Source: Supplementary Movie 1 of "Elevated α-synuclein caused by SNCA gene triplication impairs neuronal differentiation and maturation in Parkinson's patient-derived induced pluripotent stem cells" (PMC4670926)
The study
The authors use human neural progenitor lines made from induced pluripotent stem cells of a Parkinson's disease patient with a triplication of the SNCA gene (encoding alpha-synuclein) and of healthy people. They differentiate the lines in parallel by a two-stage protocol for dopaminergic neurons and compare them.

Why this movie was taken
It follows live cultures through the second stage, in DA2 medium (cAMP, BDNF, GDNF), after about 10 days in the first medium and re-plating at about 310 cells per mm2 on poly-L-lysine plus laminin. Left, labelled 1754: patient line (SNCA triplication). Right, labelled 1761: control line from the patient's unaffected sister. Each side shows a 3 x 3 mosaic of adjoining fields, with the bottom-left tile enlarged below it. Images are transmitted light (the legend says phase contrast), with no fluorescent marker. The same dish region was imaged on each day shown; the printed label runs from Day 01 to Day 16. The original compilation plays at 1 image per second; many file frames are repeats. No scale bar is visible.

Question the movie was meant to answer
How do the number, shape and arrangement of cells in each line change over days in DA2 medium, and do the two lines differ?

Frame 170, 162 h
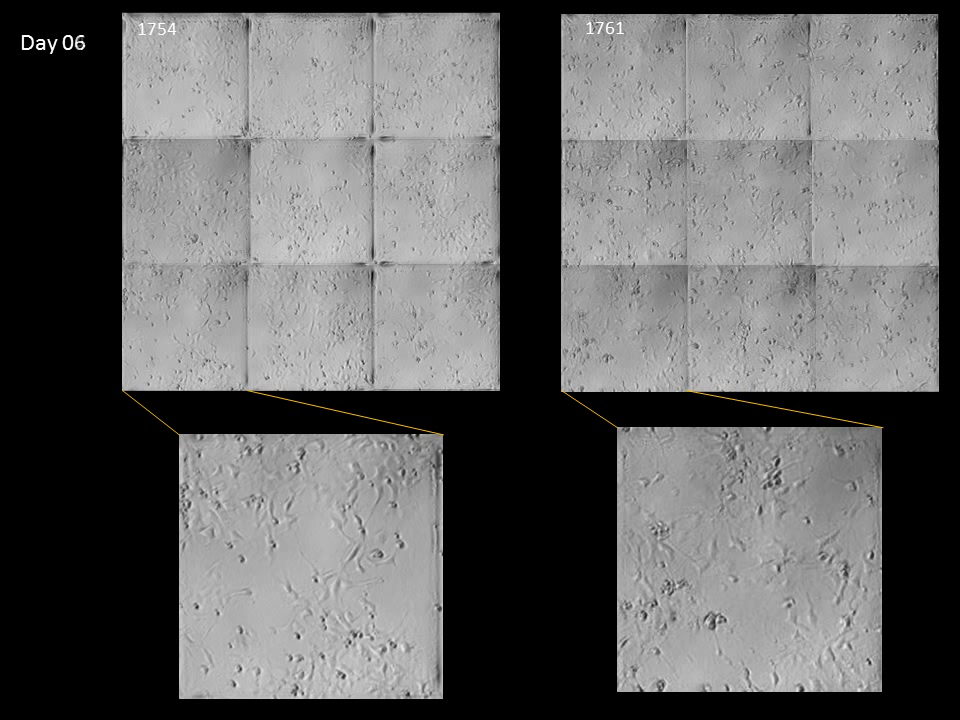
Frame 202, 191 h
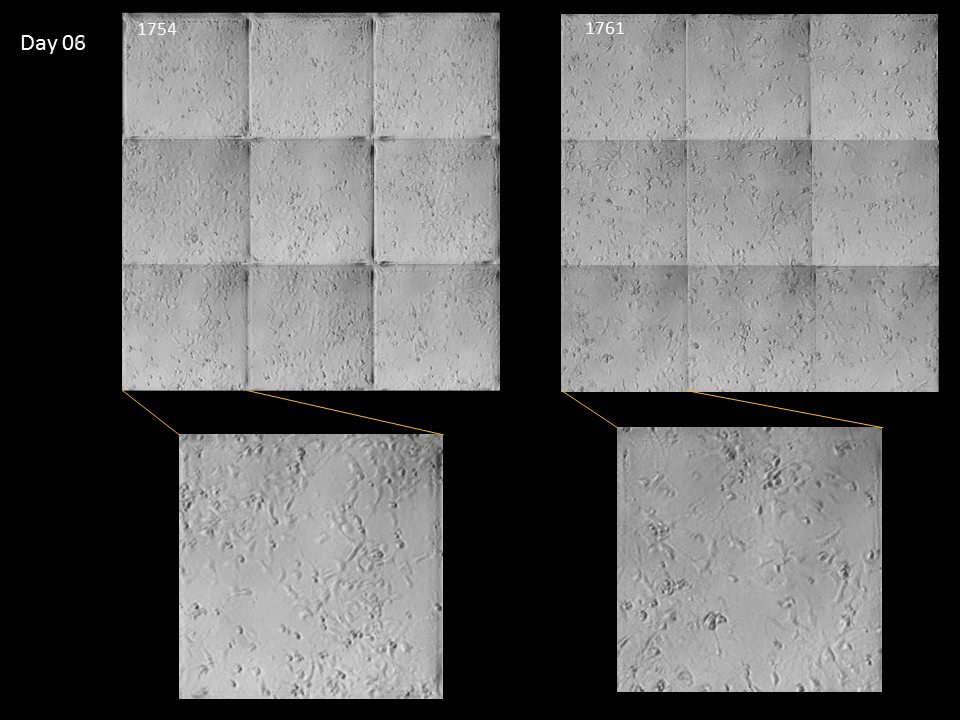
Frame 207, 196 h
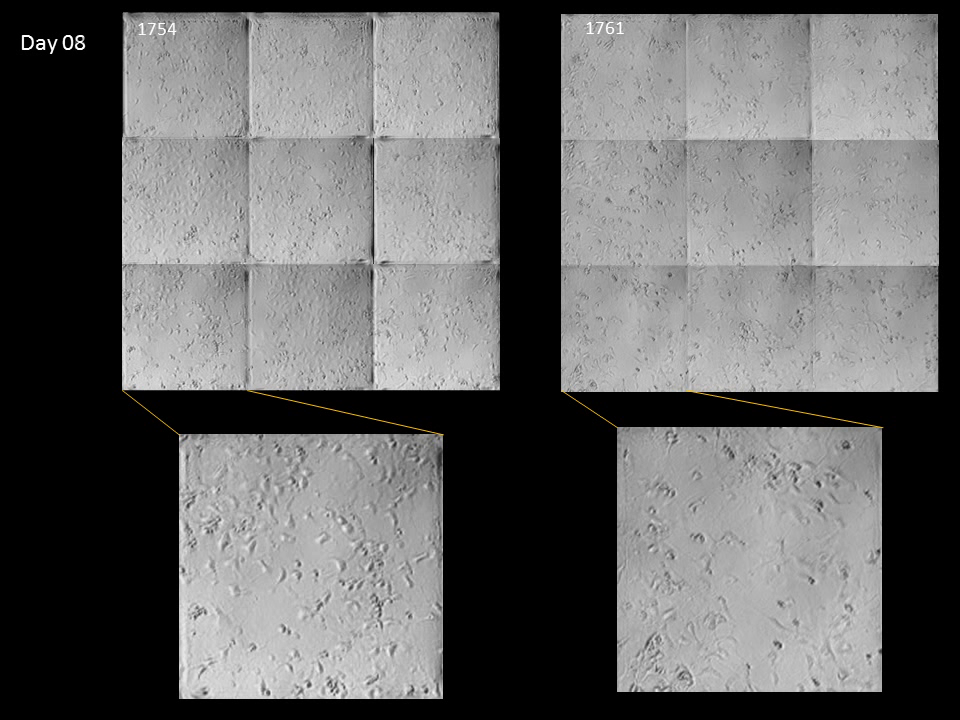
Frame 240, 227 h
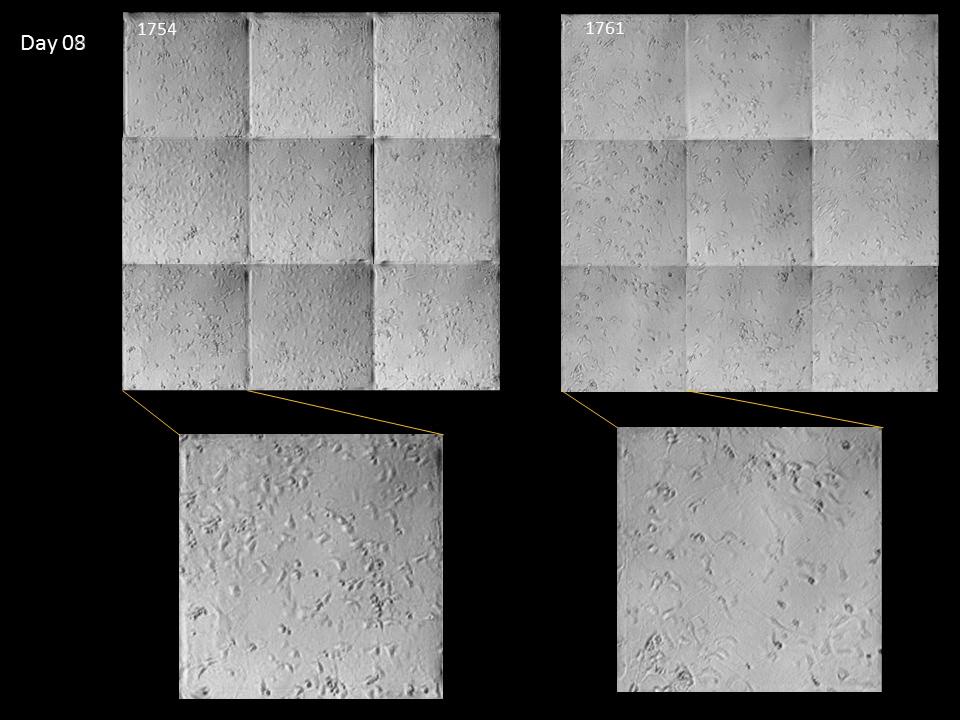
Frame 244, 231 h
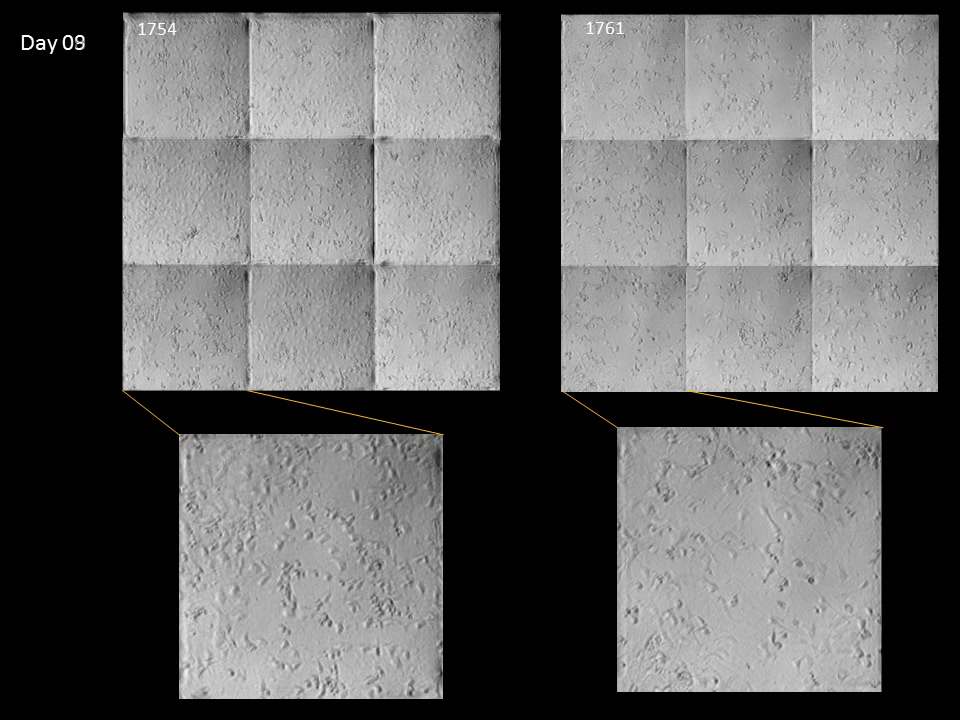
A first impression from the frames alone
The patient line gains cells only after about a week at a level density similar to the control. Seen: both lines stay at similar density through Day 04. Between Day 06 and Day 08 the patient mosaic rises to about one and a half times the control, with every patient tile denser. By Day 16 it is about twice its own start, while the control is near its start. Inference: a constant growth advantage should show from the first days, so the late onset suggests something switches. Options are recovery of a cycling subset, a rare clone becoming numerous enough to matter, early death that masks division, or control cells leaving the cycle while patient cells do not. Better survival alone cannot double an attached population. Established knowledge: DA2 factors are expected to favour cell-cycle exit.

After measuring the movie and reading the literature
Patient cells multiply mainly after day six
In this one movie the Parkinson's patient cells about double in 16 days, with the fastest rise between days 6 and 9, while the sister's control cells stay level; the authors already say that the patient cells first cluster and then some go on dividing.

What the claim needs most is missing: there is no division or death marker, no hourly imaging and no second dish, so the cause of the rise cannot be tested. What can be tested is the count. The file is 11 daily stills joined by cross-fades.

Over nine tiles the control stays level (658 on Day 1, 630 on Day 16) while the patient culture goes from 717 to 1514. The patient rise is uneven: about 2% a day to Day 6, 13% from Day 6 to Day 9, then 3%. Nine of nine patient tiles gain between Days 6 and 9, and nine of nine are denser than the matching control tile on Day 8. By eye in four matched crops per line, patient over control is 1.19, 1.03, 1.40 and 1.68 on Days 1, 6, 8 and 9. The region is the same from Day 6 to Day 8, and patient sharpness is unchanged. So the late divergence is real in these two dishes.

Several results speak against its size and sharpness. The automatic ratio is already 1.2-1.3 on Days 3-6. Day 8 over Day 6 ranges from 1.23 to 1.61 with the threshold. Three crops in the enlarged tile barely rise. The control falls from Day 6 to Day 8 in both counts, which inflates the Day 8 ratio. Patient cells are clumped on Day 4 and evenly spread by Days 8-9, so early cells are harder to count.

That 'something switches' is not established. A lag model never fits best; a step with slope beats a plain exponential clearly at one threshold, marginally at another and loses at the third. A rare clone is unlikely, since all tiles rise and growth then slows. The best reading is that some patient-line cells keep dividing while the control does not increase. Division is inferred; influx, early death and a simple dish or clone difference remain open. Nothing here ties the effect to SNCA.

The nearest known result is the source paper: control cells 'rapidly became post-mitotic', while patient cells clustered, 'after which some cells continued to proliferate'. The figures opened (2, 4, S2, S3, S5, S6) plot no cell numbers over days. What is left as new is a count and a timing. An earlier study of the same family's progenitors found fewer patient cells in S phase in growth medium, which argues against a general growth advantage. Low score: real in direction, less sharp than claimed, already stated in words.

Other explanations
1. Detection. For: size depends on threshold; three enlarged-tile crops nearly flat. Against: by eye, patient crops rise in 4 of 4 and the control treated the same way does not. Contributor 60%, whole effect 15%.
2. Migration into the field as clusters disperse. For: clumping falls after D4; authors note migration. Against: 9 of 9 tiles gain, but the surrounding dish is not shown. Main cause of the D6-D9 rise 15%.
3. Early death masking steady division. For: small dark bodies present on many days. Against: end-point LDH low and similar between lines, which does not cover D1-D6. Untested; contributor 25%.
4. Rare clone overtaking. Against: 9 of 9 tiles rise and growth then slows. 5%.
5. Field or focus change. Against: registration and sharpness. Patient side 5%; control D8 image is low in contrast and does affect the ratio.
6. Dish, clone or line difference unrelated to SNCA. One dish per line; cannot be excluded.

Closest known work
Nearest: PMC4670926 (source, opened), same cultures, says in words that patient cells cluster early and some then continue to proliferate while controls become post-mitotic. Left as new: only the counts and the D6-D9 timing, from one dish per line.
PMC4229205 (opened): 1754 and 1761 progenitor clones; FEWER S-phase cells in SNCA-Tri (24.4% control against 15.7%) in growth medium. Opposite direction, earlier stage, other medium.
PMC10728202 (opened in passages): GBA-N370S organoids keep more SOX2+ progenitors with lower NURR1 and TH, but arrested and without overgrowth.
PMC9581971 (opened in passages): SNCA triplication siblings gave one highly proliferating NPC line and one unstable; isogenic copy-number lines had similar TH yields. Warns of line effects.
PMC9954141 (opened in passages): SNCA triplication organoids, late dopaminergic loss; no early growth curve seen.
PMC4871453 (abstract only): variable differentiation across PD lines.

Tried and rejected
Fixed low threshold on enlarged tiles picked up neurites and noise; replaced by a contrast-relative one. Textured area rejected as a density measure, as contrast varies by day (patient 0.50-0.98, control 0.45-0.77). First registration script failed, redone. Pure step and lag models did not beat a plain exponential. Rare clone rejected on uniformity. Unblinded grid counts not used. My earlier statement that the lines already clearly differ on D6 is weakened by the matched by-eye control count (ratio 1.03).

